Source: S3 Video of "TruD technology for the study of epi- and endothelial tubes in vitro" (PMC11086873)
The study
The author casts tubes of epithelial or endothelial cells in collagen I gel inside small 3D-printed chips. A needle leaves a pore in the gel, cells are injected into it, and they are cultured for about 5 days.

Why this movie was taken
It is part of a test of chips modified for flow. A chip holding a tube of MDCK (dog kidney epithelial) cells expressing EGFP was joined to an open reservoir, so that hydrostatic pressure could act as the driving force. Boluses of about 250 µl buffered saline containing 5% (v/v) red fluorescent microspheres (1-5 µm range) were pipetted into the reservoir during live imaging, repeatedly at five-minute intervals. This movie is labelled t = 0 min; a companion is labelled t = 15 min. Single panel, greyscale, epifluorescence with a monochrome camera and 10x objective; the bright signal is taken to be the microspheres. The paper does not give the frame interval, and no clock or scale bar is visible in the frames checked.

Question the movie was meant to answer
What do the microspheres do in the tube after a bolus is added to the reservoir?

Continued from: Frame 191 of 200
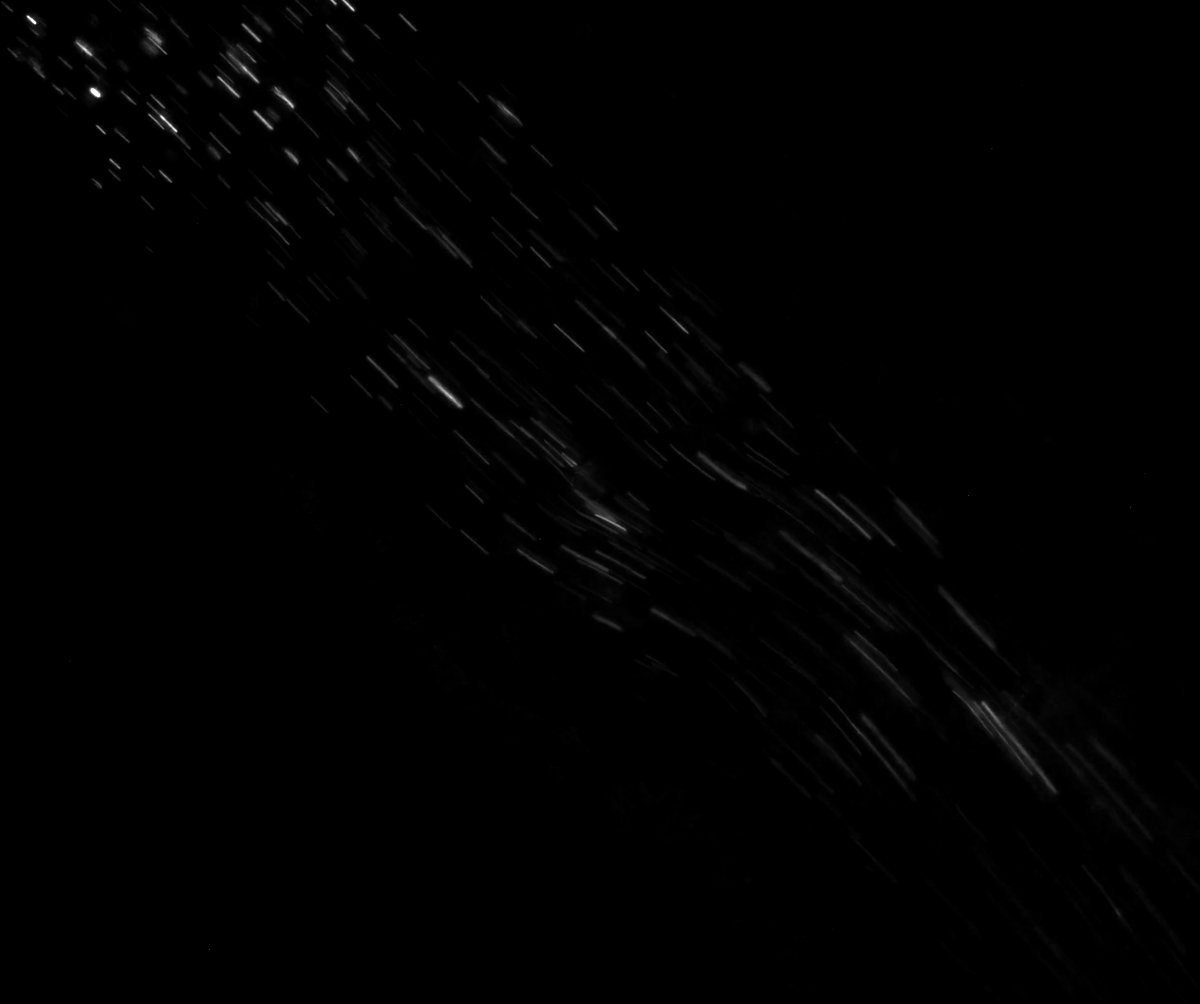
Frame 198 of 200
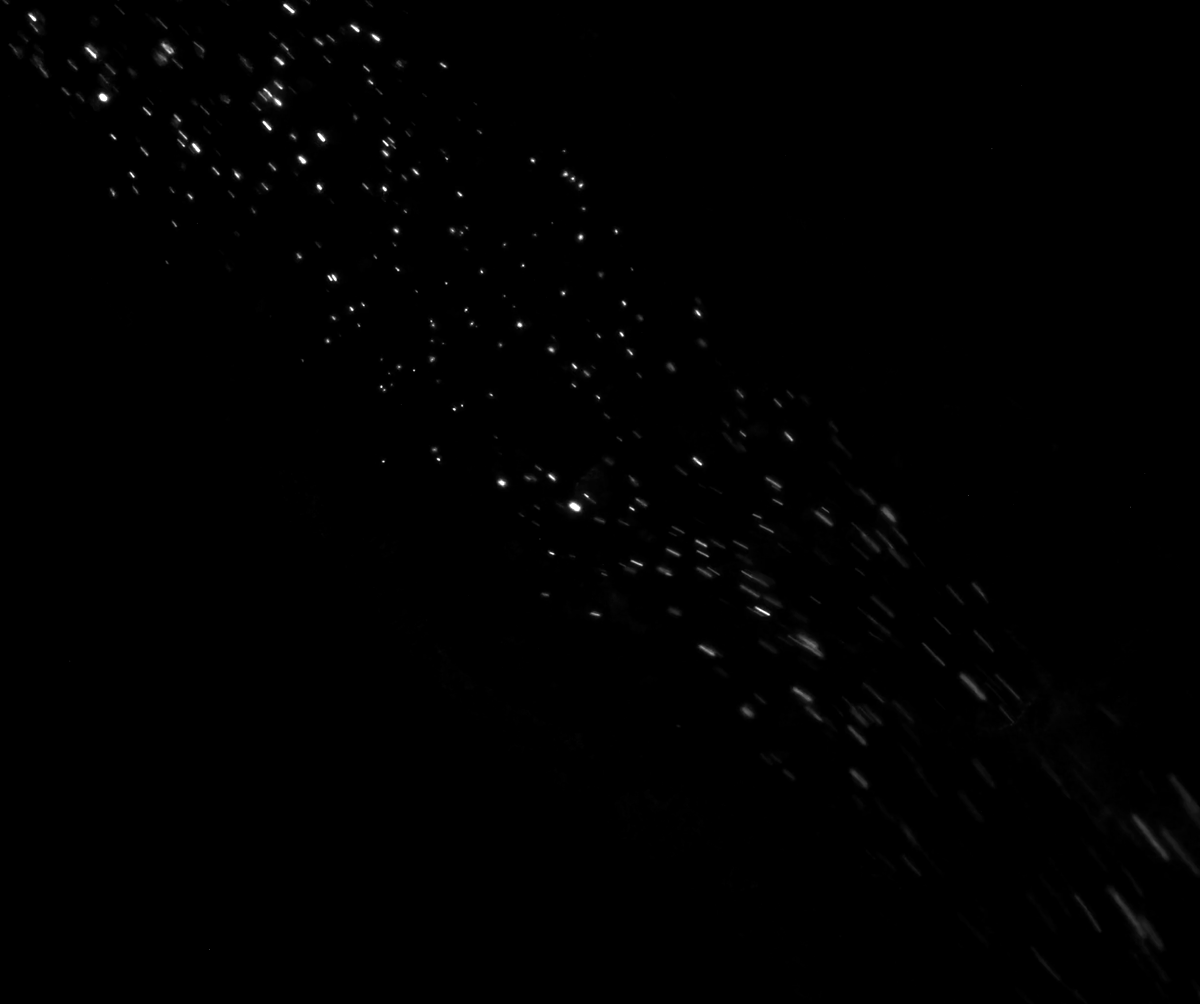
The tubule's reversed flow is collapsing, and a second reversal has begun at its inlet end. The bright bead approaching the bulge shortens its steps steadily, to about a quarter. Near the inlet, beads slow to dots and then edge back the way they came, re-forming short dashes. By the end the near-still zone has shifted toward the bulge, while beads beyond it still stream downstream.

This is no longer simple pipe flow, because fluid moves away from a still zone in both directions. Beads at every position across the width agree, and those near both edges drift slightly toward the axis. Layers moving differently with depth would not readily give that pattern. The driving pressure is probably fading while the compliant gel recoils and squeezes stored fluid from the lumen. Inflow through the wall from the gel could look the same; no narrowing is resolved. Shear on the MDCK cells should now differ in direction along the tube.

The number of visible beads hardly changes over these last frames, so the sparse stream is genuinely dilute. None visibly crosses into the gel or stays attached.

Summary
The system is an artificial kidney-type tubule: MDCK cells lining a pore in collagen gel. Pressure differences drive saline along its lumen, and microspheres report the flow. Times are frame numbers, because the interval is unknown.

The lumen holds no detectable beads until about frame 45. The first beads enter mid-lumen from one end, and their speed roughly triples by frame 90. The stream then fills and slows, with abrupt pauses and surges at frames 105–116. From frame 118 to 166 one-way flow is smoother but loses little more than a third of its speed, with small shared pulsations of about 10%. Mid-stream beads outrun those near the walls several-fold, so laminar flow stretches the bolus, and tracks bend around a fixed bulge.

At frame 168 the whole flow brakes, and by frame 170 it has reversed. The reversed flow strengthens to about frame 177, carries ever fewer beads, and fails from its inlet end between about frames 180 and 191. By frame 198 beads edge back near that inlet while others beyond the bulge still stream on. The epithelium should therefore experience uneven, pulsing and reversing shear, but no cell response is visible.

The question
The movie answers in part. Microspheres enter an empty lumen, run through it in smooth, nearly parallel streams, fastest mid-stream and slowest near the walls and beside the bulge, and slow gradually, as a draining pressure head would predict. They then reverse together (168–170), run back while thinning about sixfold in total bead light (168–200), and nearly stall at one end (198). None visibly enters the gel or stays fixed in place, so the tube conducts and retains particles of this size. In the companion movie at 15 min, by contrast, dozens of beads hold position while others stream past, so some are retained after repeated boluses.

The first arrival is most simply the added bolus, fed from the end where beads first appear. The reversal brings bead-poor fluid from the other end, so a second bead-rich bolus there is unlikely; what was done to the reservoir is not visible. Without scale or frame interval there is no absolute speed, and bead retention does not test tight-junction sealing.

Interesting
1. Diverging flow (frames 170–198). Reversed flow is faster downstream than at its inlet, and finally leaves a still zone in both directions, so the tube may store fluid as its compliant wall stretches, then release it; seepage through the wall is another possibility. The motion is clear: it lasts many frames, agrees across the width and was absent in forward flow. The cause is uncertain. Logged pressure with simultaneous wall imaging, in gels of different stiffness, would test this.

2. A bead-poor core beside the bulge (frames 166–177). Flow appears to divide around it, suggesting a cell clump or gel fold that creates local low-shear niches. I am moderately confident of an obstruction, but not of its identity. Confocal EGFP and collagen-reflection imaging would resolve it; staining cilia would show whether cells there differ.

3. Faint borders outside the bead stream (frames 126–168). The stream fills only about 70% of the width between them. They brighten and fade with the bead load, so they are probably lit by scattered bead light, and edges of similar shape appear in the 15 min movie. They could be the pore edge, implying a thick cell layer or poorly perfused space inside it. Confidence in a real edge is fair, in its identity low. EGFP cross-sections and a small fluorescent dextran would separate these and test the barrier.

